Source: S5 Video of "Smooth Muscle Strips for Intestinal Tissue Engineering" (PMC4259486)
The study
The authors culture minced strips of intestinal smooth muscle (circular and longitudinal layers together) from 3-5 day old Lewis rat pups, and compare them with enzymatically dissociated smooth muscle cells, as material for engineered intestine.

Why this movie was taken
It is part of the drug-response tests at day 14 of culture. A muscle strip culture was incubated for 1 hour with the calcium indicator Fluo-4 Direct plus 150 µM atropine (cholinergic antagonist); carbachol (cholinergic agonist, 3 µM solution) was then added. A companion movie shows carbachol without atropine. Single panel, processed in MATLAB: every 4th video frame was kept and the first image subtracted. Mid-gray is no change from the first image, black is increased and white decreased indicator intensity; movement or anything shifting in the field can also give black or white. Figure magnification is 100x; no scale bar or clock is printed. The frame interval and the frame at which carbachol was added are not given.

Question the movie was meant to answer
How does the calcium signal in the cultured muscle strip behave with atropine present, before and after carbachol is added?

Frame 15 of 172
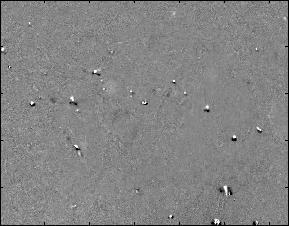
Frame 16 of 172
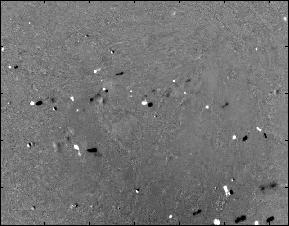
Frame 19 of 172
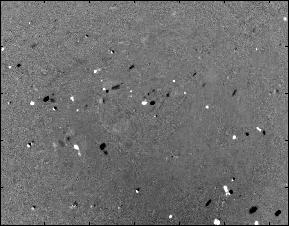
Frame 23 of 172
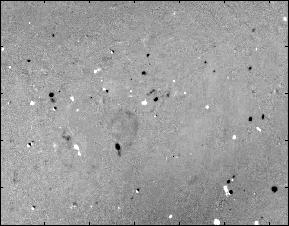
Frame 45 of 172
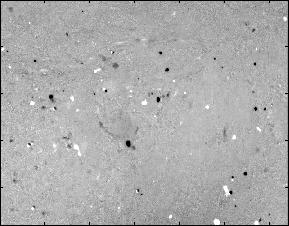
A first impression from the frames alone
One rounded cell group keeps a local Fluo-4 rhythm of about 18 frames under atropine, with no spread to the surrounding sheet. Seen: the disc gains signal again and again in a fixed outline, with rises logged near 6, 21, 42, 60, 78, 96, 113, 131, 150 and 170, and rests in between. Most rises are fast and the falls slow. No front leaves it, and neighbours do not move with it. Known: ICC pacing does not need muscarinic receptors. Inference: a compact mass holds its own oscillator but is electrically or mechanically isolated from the sheet. The isolation is as interesting as the rhythm, because an engineered muscle needs its pacemaker to entrain its neighbours.

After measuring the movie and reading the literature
Muscle strip keeps its three-second beat under atropine
One small piece of cultured rat gut muscle pulsed ten times, about every three seconds, with its muscarinic receptors blocked, nine of those after carbachol was added; rhythm under atropine is already reported and plotted in the source paper, and the claim that the piece is cut off from its neighbours was not tested.

What cannot be decided comes first. The claim that the beating mass is electrically or mechanically isolated needs a coupling test, gap-junction and ANO1 block, and staining of the border. None can be run on this movie.

What is seen is sound. One rounded body rises ten times, at a mean interval of 18.2 frames, SD 1.6. One rise precedes the field-wide disturbance that probably marks carbachol addition (inference), and nine follow it. None of 123 equal-sized regions carries the rhythm, and sharpness does not cycle with it. Three of the ten beats fall beside sizeable brightness steps, so those timings are weaker. Brightening of the rim exceeds that of the centre, so some contraction may be mixed with the calcium signal.

The body is the muscle strip under test. The authors' arrows mark it in Fig. 10D,E, and Fig. 10F plots it. They already report that atropine did not change periodicity. If their dashed trace is this movie, the beat is about 3.0 s, near their day-14 mean of 2.9 s. But, by eye, the same figure shows about 3.5 s before carbachol, about 4.4 s in another strip without atropine, and Fig. 7 shows about 10 s in native muscle. Rate effects are therefore not excluded. S2, an untreated strip, has 19.0 frames; dissociated cells show no such rhythm at 252 sites.

Non-spread holds within limits. Across ten beats, the disc's median step is 6.3 levels and no tile exceeds 0.79. In single beats, seven tile-events in three beats reach half the disc's step. A follower of 38% of the disc, the strength of the 'ganglia' strand in S2, would be found; one of 20% would be found in 92% of tiles with all beats but only 42% with the five clean ones. S2's open sheet is silent as well, without atropine. Silent outgrowth is thus seen in both movies and is no sign that the drug, or a broken connection, is responsible. The paper says calcium often swept across fields, and a later culture study saw propagation between clusters, so this field may not be typical.

One small addition remains: local subtraction reveals beats after carbachol that brightness steps hide in Fig. 10F. Without atropine, S4 shows a sustained rise in two strips with no clear beat. Muscarinic block predicts that contrast (established pharmacology). Pacing by interstitial cells of Cajal is likely but untested here. The finding is real, ordinary and already in the source paper.

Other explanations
(1) Periodic illumination, focus or stage movement: about 2%. For: real field-wide steps near 3-4 of 10 beats. Against: steps are aperiodic, locally subtracted controls and sharpness lack the rhythm.
(2) Contraction or thickening of the strip rather than calcium: about 20% as a sizeable part, under 5% as the whole. For: response is strongest at the rim, 10.0 against 3.5 at the centre. Against: darkening fills the disc, and the ring just outside falls only 0.8 levels. Not separable without a reference channel; either way the tissue is beating.
(3) Drifting debris: under 1%; debris leaves tracks, the disc is fixed.
(4) True block of coupling between strip and sheet: about 20%. For: no tile follows in the 10-beat median. Against: S2's open sheet is silent without atropine; small transients fall below the limit; coupling untested.
(5) Atropine causes the silence of the sheet: about 5%; one movie with it, one without, different fields, and both sheets are silent.

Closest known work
Nearest: PMC4259486 (source; opened, text and figures): same disc, same experiment, rhythm retained under atropine. Left as new: only that nine beats follow the carbachol addition, and that no sheet tile follows in the 10-beat median, both in one movie.
PMC5931477 (opened, passages): cultured intestinal muscularis clusters with periodic contraction and Fluo-4 oscillation, stopped contraction with niflumic acid, tonic contraction with carbachol; there calcium did propagate between correlated clusters, unlike here. Atropine is not among its seven listed drugs.
PMC6131399 (opened, passages): rhythmic Fluo-4 oscillation in cultured mouse interstitial cells of Cajal; no atropine hit.
PMC7806270 and PMC7817771 (search abstracts only): interstitial cells pace adjacent muscle; myogenic contractions persist under tetrodotoxin.
PMC4401267 could not be opened.

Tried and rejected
Control discs: none of 123 with the rhythm. Sharpness: no matching period. A second mass at x278,y116 brightens at frames 25-40 but has no 18-frame rhythm, power 0.04. Beat-triggered averages: no front outside the disc; faint broad gradients remain. Per-beat tiles: 7 of 10 beats clean, 7 tile-events over half the disc's step in the other three. Follower injection sets the limit at roughly 20-38% of the disc. S2's second strip shares a 19-20 frame period, out of phase by 8 frames or about half a cycle, so strips in that field may be coupled or merely similar. Contraction halo: 0.8 levels outside a rim of 10. I withdraw 'step for step' agreement with Fig. 10F, a by-eye comparison, and the plain statement that 3.0 s matches the paper, since Fig. 10F before carbachol reads about 3.5 s.

